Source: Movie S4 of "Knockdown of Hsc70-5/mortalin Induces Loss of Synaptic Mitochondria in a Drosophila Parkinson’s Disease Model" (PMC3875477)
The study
The authors use RNAi to lower Hsc70-5, the Drosophila homolog of human mortalin (a mitochondrial chaperone linked to Parkinson's disease), and examine behaviour, neuromuscular junctions and mitochondria in larvae and adult flies.

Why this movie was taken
It belongs to the behavioural tests of larvae. It films a 4-day-old third-instar (L3) larva raised at 29°C, in which the pan-neuronal driver elav-GAL4 expresses the mortalin RNAi construct mort GD (GD47745). A companion movie films a control larva expressing RNAi against the white gene. This is a plain colour camera recording with no fluorescent marker. There is a single view, with black bars above and below the picture, and no printed label, clock or scale bar. The frames appear to be a low side view along the surface, but the paper does not describe the camera set-up. The frame interval, playback speed and scale of the movie are not stated.

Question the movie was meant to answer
How does a larva with pan-neuronal mortalin RNAi move and hold its body, at rest and during locomotion?

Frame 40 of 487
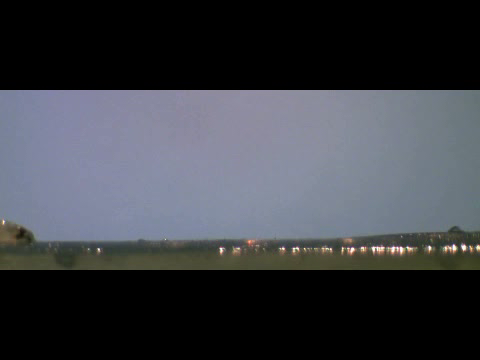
A *Drosophila* larva crawls as a soft, fluid-filled tube. Segmental circuits in its ventral nerve cord fire in sequence, motor axons release glutamate onto body-wall muscles, and during forward crawling a contraction wave runs from tail to head, with the mouth hooks anchoring the front. Left and right sides contract together, while the balance of dorsal and ventral muscle tone sets whether an end lies flat or lifts.

In this larva, elav-GAL4 drives mortalin RNAi in neurons, so the muscles should keep their own mortalin. Mortalin helps import and fold mitochondrial proteins, so its loss would probably weaken energy supply and calcium buffering at motor terminals. Motor axons to the tail segments are the longest, so posterior posture is a sensible place to look for a defect; in larvae with impaired axonal transport, the tail flips upward during crawling.

For now only one end of the animal has come into view, rounded and resting low against the surface. The dark mass inside its pale, translucent tip is probably the mouth hooks and pharyngeal skeleton, which would make this the head, leading. The remaining segments are out of view, so neither tail posture nor peristalsis can be judged, and a single frame cannot show whether the larva is advancing or resting.

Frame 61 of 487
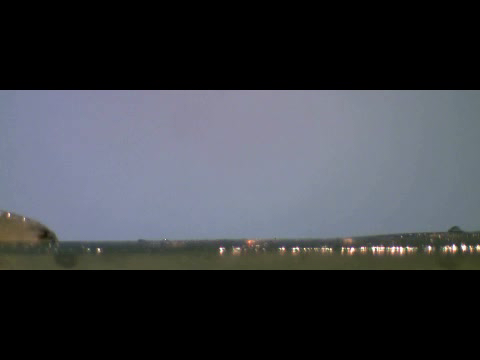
The larva is advancing head first, and this interval captures what looks like the end of one stride and the start of the next reach. The tip at first holds its place against the surface while the body behind it rises into a steeper wedge. The head then becomes tall and blunt, with its dark internal mass set back from the front, as expected when a contraction wave reaches the anterior segments and shortens and thickens them. Finally the head lengthens, flattens and pushes forward, carrying the dark mass back near the tip. This movement supports reading that mass as the mouth hooks and pharyngeal skeleton. Circular narrowing and fluid pressure probably drive the extension as the longitudinal muscles relax.

Motor neurons with mortalin RNAi can therefore still drive anterior shortening and extension, with the head kept low. Successive frames repeat, so the apparent pauses cannot be timed. The tail remains out of view.

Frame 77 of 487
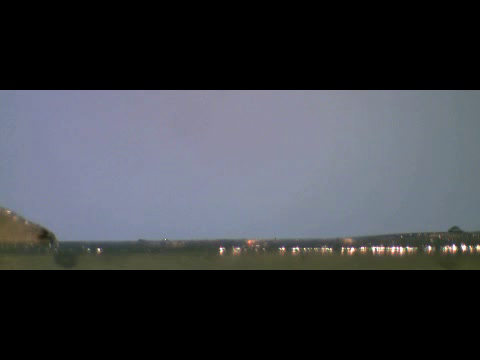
The larva keeps its head planted while the segments behind it shorten and thicken, which is how the previous stride also began to close. The tip and its dark mouth-hook mass stay at the same spot on the surface, while the back behind them changes from a low dome to a steeper slope. That fixed front suggests the mouth hooks are gripping, so the shortening pulls the body up toward the head instead of dragging the head back. Most likely a contraction wave is arriving from the rear, and since the fluid-filled body keeps nearly constant volume, shortened segments bulge in height.

Seeing this sequence begin again supports rhythmic forward crawling, so the mortalin-depleted neurons can still restart the anterior part of the cycle. The change comes as a single jump between repeated frames, so its speed cannot be judged. A wave travelling along the body is still inferred, because the middle and tail remain out of view.

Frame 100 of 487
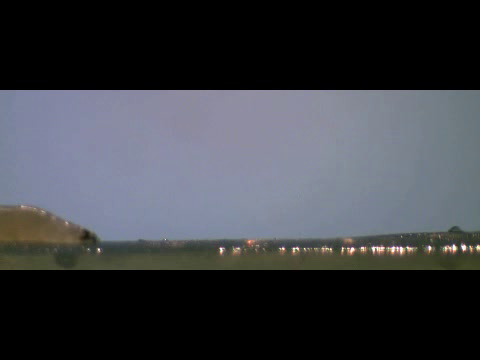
The larva completes a stride: it gathers its head, reaches, plants it and begins to pull up behind it. The anterior segments first shorten into a tall, blunt front with the mouth-hook mass drawn back, as if the contraction wave had reached the head. The head then extends by slightly more than the body's visible height and bends down so that its tip meets the surface, while the underside just behind arches clear, leaving a visible gap. Lifting this stretch probably reduces drag as the head reaches; ventral muscle shortening near the tip could produce the downward bend.

Next the gap closes and the body behind rises into a slope while the tip stays put, strengthening the case for mouth-hook anchorage. The same wedge, blunt and extended shapes recur in order, so neurons expressing mortalin RNAi still coordinate this anterior cycle. The tail remains hidden, leaving posterior posture untested.

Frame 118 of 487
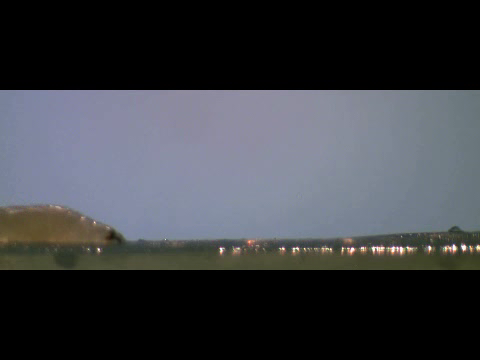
The larva takes another forward step and starts pulling its body up behind it. The anterior segments first round up into a blunt front with the mouth-hook mass set back inside, as expected when the contraction wave reaches the head. The head then lengthens and slopes down to the surface, and the mouth-hook mass stretches forward into the tip, probably as longitudinal muscles relax and the hooks are protruded. After that the tip holds its place while the back behind it rises into a wedge, repeating the anchored pull. The back now crests a short way behind the head and dips slightly further back, which hints at a local band of contraction and modestly supports a travelling wave.

The planted tip advances by about three-quarters of the visible body height. This reach looks shorter than the last and shows no clear gap beneath, but two strides cannot separate a defect from normal variation. Mortalin-depleted neurons keep the order of the cycle; tail posture remains unseen.

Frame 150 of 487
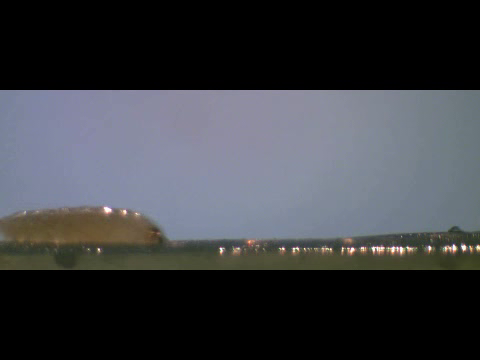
The larva completes another stride, and a contraction wave can now be followed along its body. After the head bunches up, it reaches forward by slightly more than the visible body height and plants its mouth-hook region. While the tip holds that place, the thickest part of the body shifts from the rear of the visible region to just behind the head, with the back dipping behind it, and then into the head, which turns blunt. This forward-moving bulge is what peristalsis predicts: segmental motor circuits firing in sequence, each shortened segment swelling under nearly constant volume. Mortalin-depleted neurons therefore still pass activity forward through this stretch.

The longer reach makes the previous shorter one look like ordinary stride variation. At the rearmost visible part, the body now narrows and its underside curves up off the surface. This may be the approach to the tail, either tapering or being lifted, but the tip is still out of view, so a posture defect cannot yet be called.

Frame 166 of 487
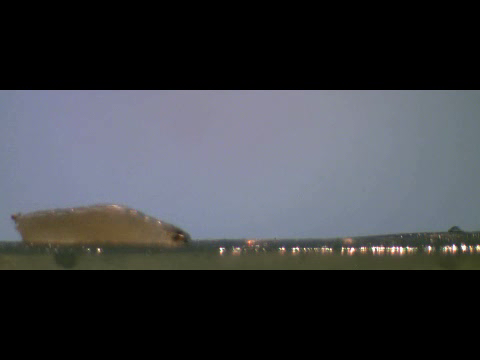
The larva takes another step, and its whole body comes into view. Across a single jump between repeated frames, the blunt head lengthens forward by roughly half a body height and the tail enters view behind. Head and tail therefore both advance in this step. In normal larvae, tail and head move together in the piston phase of a stride (PMC9199175), but this jump cannot establish simultaneity. The mouth-hook region then settles onto the surface, and the body's crest shifts slightly headward while the rear back flattens, consistent with a contraction wave moving forward.

The small dark rear point is probably the posterior spiracles, about two-thirds of the body's height above the surface. That height alone is not abnormal: spiracles sit dorsally, and those of the companion control larva ride in a similar range. The difference lies beneath them. Here the underside is cut away, so the tail tip overhangs its rearmost contact by about a third of a body height, whereas the crawling control's rear face drops steeply to the surface. Normal larvae plant the terminal segment and two tail processes as an anchor before each forward wave (PMC11265794). This larva's terminal segment is clear of the surface here, which could reflect weak ventral drive or excess dorsal tone from mortalin-depleted motor neurons.

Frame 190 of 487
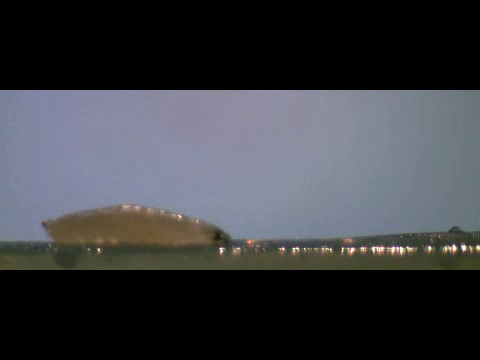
The larva finishes one stride and begins gathering its body for the next, with both ends now in view. While the head holds its place, the tail moves slightly forward and the front becomes tall and blunt, so the body shortens toward the mouth-hook anchor as the wave reaches the anterior segments. The head then reaches forward by about a fifth of the body length as the tail moves up behind. It dips so that the mouth hooks meet the surface, and the back crests near mid-body, probably the next wave moving headward. Head and tail again advance within one jump, compatible with the gut piston but not proof of it.

The tail's dark point drops from about two-thirds to half of the body height, so its height changes with the stride. What persists is the cleared underside: the overhang almost closes as the front bunches up, then reopens to about a third of body height as the head reaches. The mortalin-depleted motor neurons still bring the rear forward, and the tail does not bend up above the back, but its terminal segment does not settle on the surface.

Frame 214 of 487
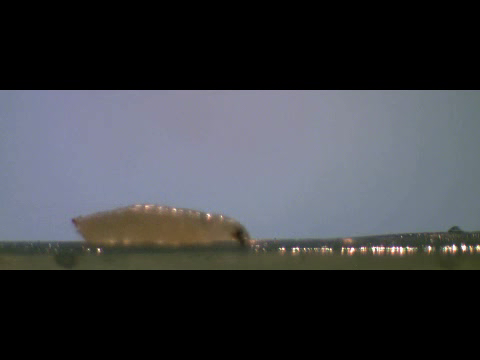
The larva carries another contraction wave forward and reaches again, and this stride separates tail movement from head movement. While the mouth-hook region stays planted, the crest shifts from mid-body to a steep shoulder behind the head and the tail creeps forward. The tail then advances by about a tenth of body length while the head gains little and its mouth-hook mass sits back, leaving the body at its shortest. Only then does the head reach out, bending sharply so the mouth hooks point down onto the surface. The earlier paired advances of head and tail may therefore reflect coarse sampling. The control larva's tail also makes advances in which its head gains little, so this separation is not a sign of the knockdown.

The tail sinks to about a third of body height as the wave nears the head, then climbs back to half as it is drawn forward, and its overhang grows from about a sixth to about 40% of body height. Wild-type larvae keep a flat posture when crawling, while axonal-transport mutants raise the tail (PMC3694009). This larva's back still slopes down to its tail, so there is no strong flip, but the rear stays undercut where the control's does not.

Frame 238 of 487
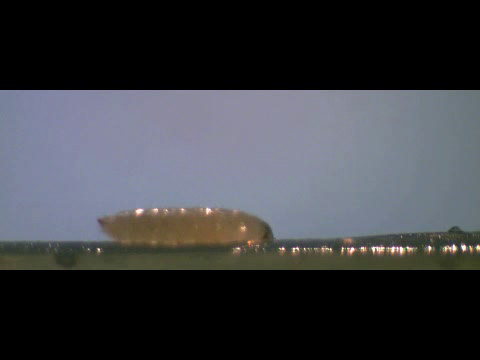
The larva completes a stride in which the head lets go of the surface before reaching, a release step not clearly caught earlier. While the mouth-hook region stays planted, the back rises and fills out toward the head, as expected of a forward-moving contraction wave. The head then appears raised and blunt, its dark tip in the upper half of the body height with a gap beneath. Dorsal muscles of the anterior segments probably lift it as the mouth hooks disengage. Next it extends and bends down to plant about 13% of a body length ahead of its old position. The tail covers about the same distance, mostly in two steps, so the body returns to nearly its starting length.

The control larva also lifts its head clear of the surface between plants, so this release belongs to normal crawling. The spiracle point stays at roughly 55–65% of body height, without the deep dip seen last stride, and the underside overhang widens again as the head replants. Mortalin-depleted neurons still coordinate release, reach and rear advance; the rear contact is what differs from the control.

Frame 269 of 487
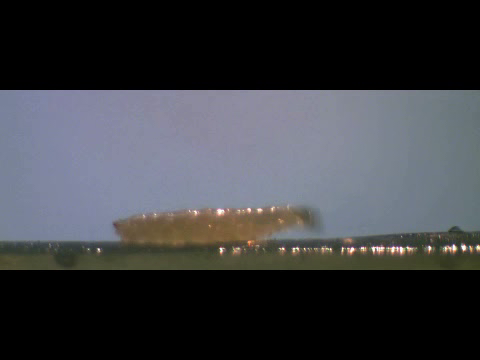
The larva carries another wave to its head, then reaches out with the head held in the air instead of planting it. With the mouth-hook region still gripping, the crest of the back moves from mid-body to just behind the head. The underside there arches off the surface while the tail inches forward. In one jump the head then releases and extends by roughly a quarter of body length, the longest reach so far, and the tail gains a little more. About the front quarter now hangs clear, so the dorsal muscles of the anterior segments probably hold it up against gravity while the middle of the body provides the footing.

This may be an exploratory head lift or a reach caught before planting; the blurred tip suggests movement or a turn out of the focal plane. The tail meanwhile falls from nearly two-thirds to about half of body height. Mortalin-depleted motor neurons can thus lift the head while the tail stays relatively low, again without an upward tail flip.

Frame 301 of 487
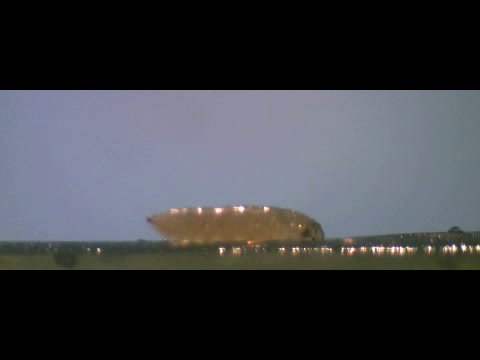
The larva lowers its raised head to the surface, and a new contraction wave then pulls the body up behind it. The tip touches down about as far forward as it had been held in the air, so the lift noted earlier looks more like a high reach caught before planting than an exploratory search. The larva then holds its length, both ends shifting by only about 2% of body length, including a slight backward slip.

Next the back crests near mid-body, and the crest moves headward until the front stands steep and blunt with the mouth-hook mass still low. The tail gains about an eighth of body length, mostly in the last jump, while the head holds its place. This large one-ended shortening again argues for mouth-hook anchorage.

The tail rises from just under half to about 60% of body height, its underside clear as it comes forward. Mortalin-depleted motor neurons still drive a strong rear pull, and the lift remains within the range of earlier strides.

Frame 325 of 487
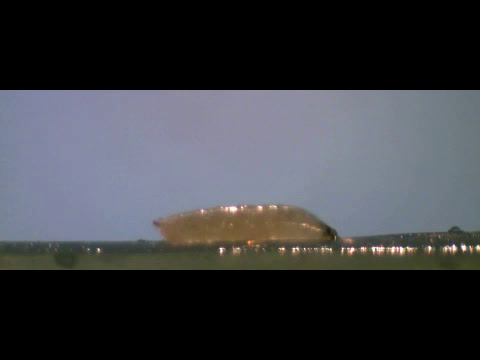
The larva ends its pull with a short reach, then starts another wave before it has fully lengthened again. The blunt front holds still at first. In one jump the anterior segments then thin into a long slope and the mouth-hook mass slides forward to the tip, which plants about 8% of a body length ahead. Earlier reaches covered 15–25%, and the tail gains only about 3%, so the body recovers less than half of the length it lost in the strong rear pull.

Next, with the tip planted, the back swells into a shoulder just behind the head, consistent with anterior segments shortening as a wave arrives. This smaller reach could mean incomplete relaxation or weaker drive from mortalin-depleted motor neurons, but stride length has varied throughout, so one case is not evidence of a defect.

The tail sinks from just over 60% to about half of body height, its underside still clear. That again shows a moderate, changing lift instead of a fixed upward flip.

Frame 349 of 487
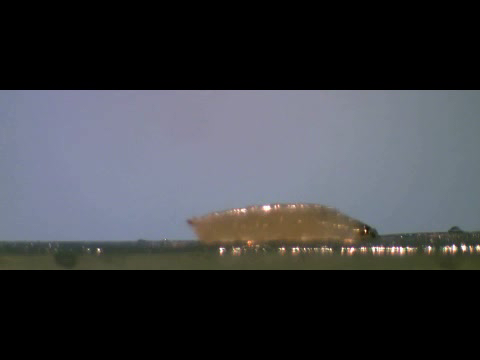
The larva lets go of its mouth-hook anchor and flips its head upward before replanting it, the steepest head lift so far. As the tail jumps forward by about 14% of body length, the head points obliquely up in the upper half of the body height, with a sharp dorsal crease behind it and the segments just behind still low. Dorsal muscles of the anterior segments probably shorten strongly while their ventral partners relax; the blurred tip means a sideways swing could contribute. The lift resembles the earlier release step, exaggerated.

The head then bends down and plants roughly a fifth of a body length ahead of its old site, and the tail gains a little more. This full reach argues against lasting incomplete relaxation after the short previous one. With the tip anchored, the crest shifts from behind mid-body toward the head, marking another wave.

The tail rises to about 65% of body height during release and falls to half as this wave advances, its underside undercut throughout. The control larva also reaches with its head clear of the surface, though without this upward tilt, so raising the head is normal and one steeper lift is not evidence of a defect.

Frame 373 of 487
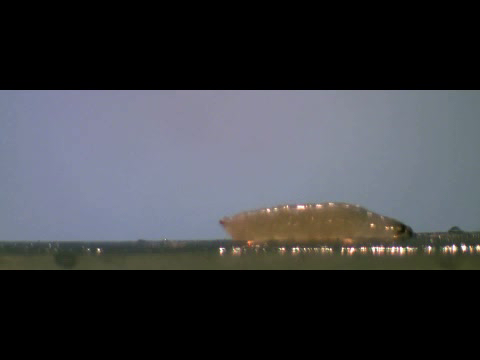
The larva completes another stride, this time without flipping its head up, and starts the next wave. As the contraction reaches the front, the tail jumps forward by about 14% of body length while the head gains only about 4%. The anterior segments become rounded and blunt, with the front low and the mouth-hook mass blurred and set back inside, probably retracted. The head then thins and plants about 15% further ahead as the tail gains another 4%, restoring the starting length. The steep lift of the previous stride was therefore not a fixed part of this larva's release.

With the tip planted, the crest shifts from behind mid-body to ahead of it, so mortalin-depleted motor circuits again pass activity headward. The tail slips back by about 2%, perhaps from elastic recoil or imperfect rear grip; a terminal segment held off the surface would make grip harder.

The tail rises from just over half to about 65% of body height as the front shortens, then falls to half. This repeated rise and fall supports stride-linked height over constant dorsal tone. The overhang beneath it nevertheless stays at about 35–40% of body height at every phase, unlike the grounded rear of the crawling control.

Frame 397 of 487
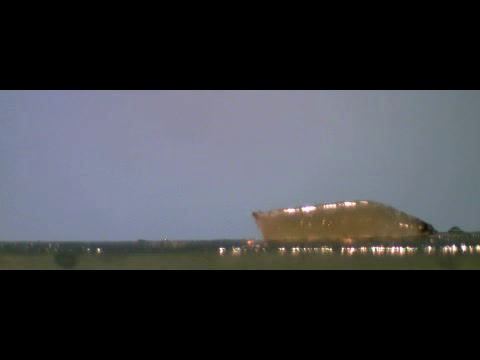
The larva takes a shorter step and starts another wave, but this time its tail does not sink as the wave moves headward. The tail first jumps forward by about 11% of body length while the anterior segments round up over a low, set-back mouth-hook mass. The head then thins and reaches about 9% further, as the tail gains another 7%, so the body stays slightly shorter than at the start. With the tip planted, the crest moves from the rear third to ahead of mid-body, again showing headward propagation despite mortalin depletion.

The tail's dark point climbs to about 65–70% of body height and stays there, turned slightly upward above a steep, cleared rear underside. At a similar wave position in the last stride it was at half height, so my stride-linked account was too tidy. Stronger posterior dorsal tone or weaker ventral drive is possible, but residual shortening could also raise it. The control's spiracles sometimes ride as high, over a rear face that reaches the surface, so the undercut, more than the height, marks this larva's posture.

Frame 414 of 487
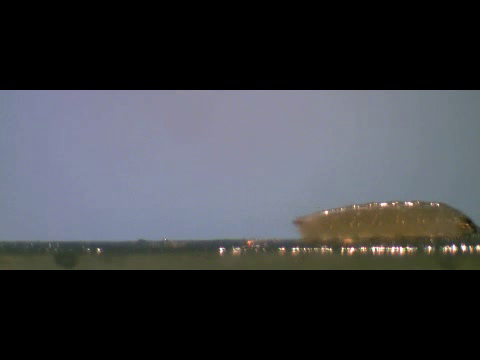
The larva finishes its stride with a long reach, and its tail sinks again. First the tail gains about 8% of body length and the front turns blunt, its mouth-hook mass blurred and low, as expected when the wave arrives there. In one jump the head then extends by at least 20% of body length, with its tip partly leaving the view. The underside behind it arches clear, above a small bump on the surface, while the tail advances another 11%. The mouth-hook region then drops toward the surface and the gap closes. The back steepens behind it as the tail moves up a little more, probably the next pull beginning.

The tail's dark point falls from just over 60% to about half of body height during the reach. The high tail of the last stride was therefore temporary, favouring residual shortening over lasting dorsal tone. Mortalin-depleted motor neurons still permit posterior lowering, but the lowering stops short of contact: the tail tip overhangs its rear footing by about 40% of body height during the reach and a quarter after it, where the crawling control shows almost none.

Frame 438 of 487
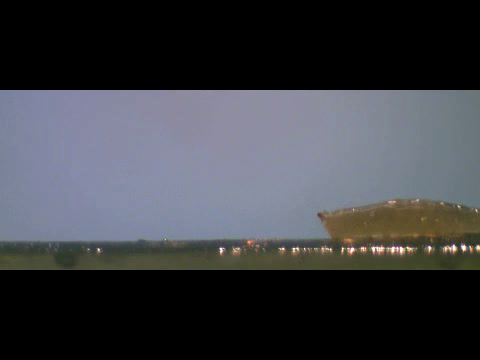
The larva brings its rear forward and then tips the tail end upward, while its head has crawled out of view. At first it holds still. In one jump the tail then gains about 12% of body length, its tip drawn into a cone that overhangs the surface by about two-thirds of body height, as expected while posterior segments are pulled up and lifted free. Next the tail barely advances, yet the belly settles back onto the surface closer to the rear, and the back behind the crest flattens into a long slope. Those segments have probably relaxed and lengthened behind a wave that has moved headward.

The spiracle point rises from just under half to about 70% of body height and now juts slightly above the back beside it. Since the rear looks lengthened and grounded further forward, residual local shortening explains this high tail less well than I argued before. Transient dorsal contraction or weaker ventral drive from mortalin-depleted motor neurons becomes more plausible. The upturn is small and its height lies within the control's range, but the control shows no comparable overhang while crawling.

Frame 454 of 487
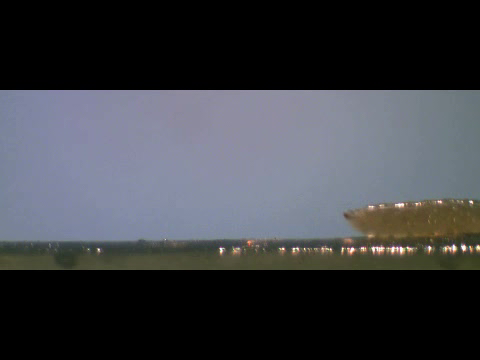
The larva carries a contraction wave headward and then pulls its rear forward, with the tail lowered between two raised positions. After a pause, the crest of the back shifts toward the unseen front while the tail hardly moves. Behind it the rear back forms a smoother slope, as expected if posterior segments stay relaxed while contraction passes on. In one jump the tail then advances by about 0.7 of a body height. Its blurred underside curves clear over about twice the previous distance, so posterior segments have probably shortened and lifted free to be drawn forward. With the head out of view, I cannot tell whether this is late in the same stride or the start of the next.

The spiracle point sinks from about 70% to 60% of body height and loses its slight upturn before the tail moves, then returns to about 70% during the advance. Any dorsal bias from mortalin-depleted motor neurons is therefore not sustained at full strength. The second rise again fits lifting during rear movement. Even at its lowest, the tail keeps an overhang of about a third of body height.

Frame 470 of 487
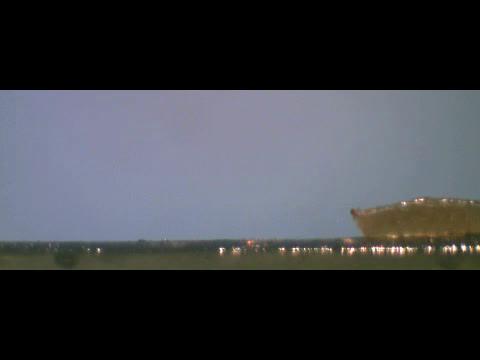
The larva sets its rear belly down again while the tail end tips upward, repeating the order seen one rear advance earlier. After a pause, in one jump, the tail moves forward by only about a fifth of body height. The belly contact extends slightly tailward, so the cleared underside shrinks to a little over half its length and steepens. The back now crests nearer the tail and slopes down gently ahead of it, probably because contraction and displaced body fluid are thickening those segments as a wave passes through.

The spiracle point, at about three-quarters of body height, is the highest so far and again juts above the back beside it. A recurring upturn as the rear regains footing points to a phase of the stride, perhaps brief dorsal contraction in the terminal segments or the tip pivoting as the belly lands. Weak ventral drive from mortalin-depleted motor neurons could exaggerate it. The upturn is small and intermittent, but the underside beneath it stays clear where the crawling control's rear rests on the surface. The head is still out of view.

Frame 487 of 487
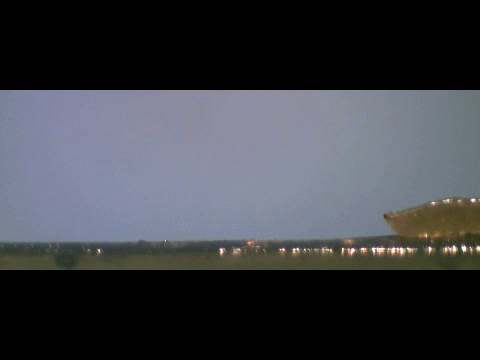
The larva makes another rear advance and starts the next wave as the movie ends. First the crest of the back moves toward the unseen front while the tail stays nearly still, leaving a long smooth slope, as expected if posterior segments relax behind a headward contraction. In one jump the tail then gains about 0.7 body heights with its blurred underside lifted clear. A smaller gain of about a quarter follows as the belly settles closer to the tail and the rear back swells again. These two steps closely match the last cycle, so mortalin-depleted neurons still repeat the posterior pattern.

The spiracle point stays near two-thirds of body height during the advance, then drops to just under 60% as the belly lands. My suggestion that the upturn recurs when the rear regains footing therefore fails here. This larva's tail shows no strong, sustained upward flip. Its constant feature is milder: the terminal segment stays undercut and off the surface through every stride, while the crawling control's rear face reaches it. That fits weak ventral drive to the last segments, though one larva of each genotype cannot prove it.

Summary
This larva crawls by peristalsis. Motor circuits in the nerve cord contract body-wall muscles segment by segment from tail to head, body fluid swells the shortened segments, and the mouth hooks probably anchor the front. Times are frame numbers because the interval is unknown; a new image appears only about every eight frames.

The head enters first (frame 40) and repeats a cycle of gathering, reaching, planting and pulling up (frames 61–118). By frame 150 a bulge can be followed headward, and by frame 166 the whole body is in view. Tail and head then advance in alternating or combined steps (frames 190–414). Reaches vary from about 8% to 25% of body length, and the head is sometimes raised before planting (frames 238, 269, 349). From frame 438 only the rear is visible, still stepping forward until frame 487.

The spiracle-bearing tail tip moves mostly between half and three-quarters of body height, dipping to about a third before frame 214. Beneath it the rear underside stays clear, so the tip overhangs its rearmost contact by about a third of body height (range about 15–65%). Neurons expressing mortalin RNAi therefore sustain ordered forward crawling, but with the terminal segment held off the surface.

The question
The movie, set beside the control, answers this for locomotion. The larva crawls forward with headward waves, mouth-hook anchorage and a working rear pull (frames 150–301, 349–414), so there is no obvious paralysis. Its tail is mildly raised: the rear is undercut in every image that shows it (frames 166–487). The crawling control's spiracles ride at similar heights, but its rear face drops steeply to the surface with almost no overhang. Only after the control has nearly stopped, with its head out of view, does an overhang of about a quarter to a third appear. The mutant's back mostly slopes down to the tail, with slight upturns around frames 397, 438 and 470, so this is much weaker than a robust tail flip, scored in axonal-transport mutants as a tail raised more than 40° (PMC3694009).

The larva also seems slower. It gains about 0.16 of a body length per stride and takes about 29 frames per stride, against about 0.23 and 20 in the control, so it covers ground at roughly half the rate if both movies play at the same speed, which is not stated. Posture at rest is not answered, because this larva never stops for long.

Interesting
First, the undercut rear persists through every phase of the stride while spiracle height varies. Normal larvae plant the terminal segment and two tail processes as an anchor before forward waves (PMC11265794), so a missing rear footing could weaken the start of each wave and shorten strides. Weak ventral drive through the longest motor axons is a plausible cause; a dorsal–ventral imbalance of posterior muscles is the explanation given for tail flips (PMC3694009). Confidence is moderate that the postures differ in these two animals and low for the cause, since surface wetness or body size could contribute. Rear contact could be mapped in many larvae of both genotypes, with ventral muscle calcium imaging.

Second, shorter and slower strides could follow from weaker neuromuscular transmission. Later work found reduced evoked junction potentials after neuronal Hsc70-5 knockdown, and slower crawling with a stronger RNAi line (PMC8526020). Confidence is low to moderate with one animal each. Timed filming with a scale would test it.

Third, two features that look odd here are also seen in the control: the tail sometimes advances while the head gains little, and the head sometimes lifts and reaches through the air before planting (mutant frames 214, 269, 349). They are therefore poor candidates for a mortalin defect. Only the steep upward tilt of the head before frame 349 has no match in the control, and a single event is weak evidence. Counting such lifts in many larvae, with mortalin rescue, would settle it.

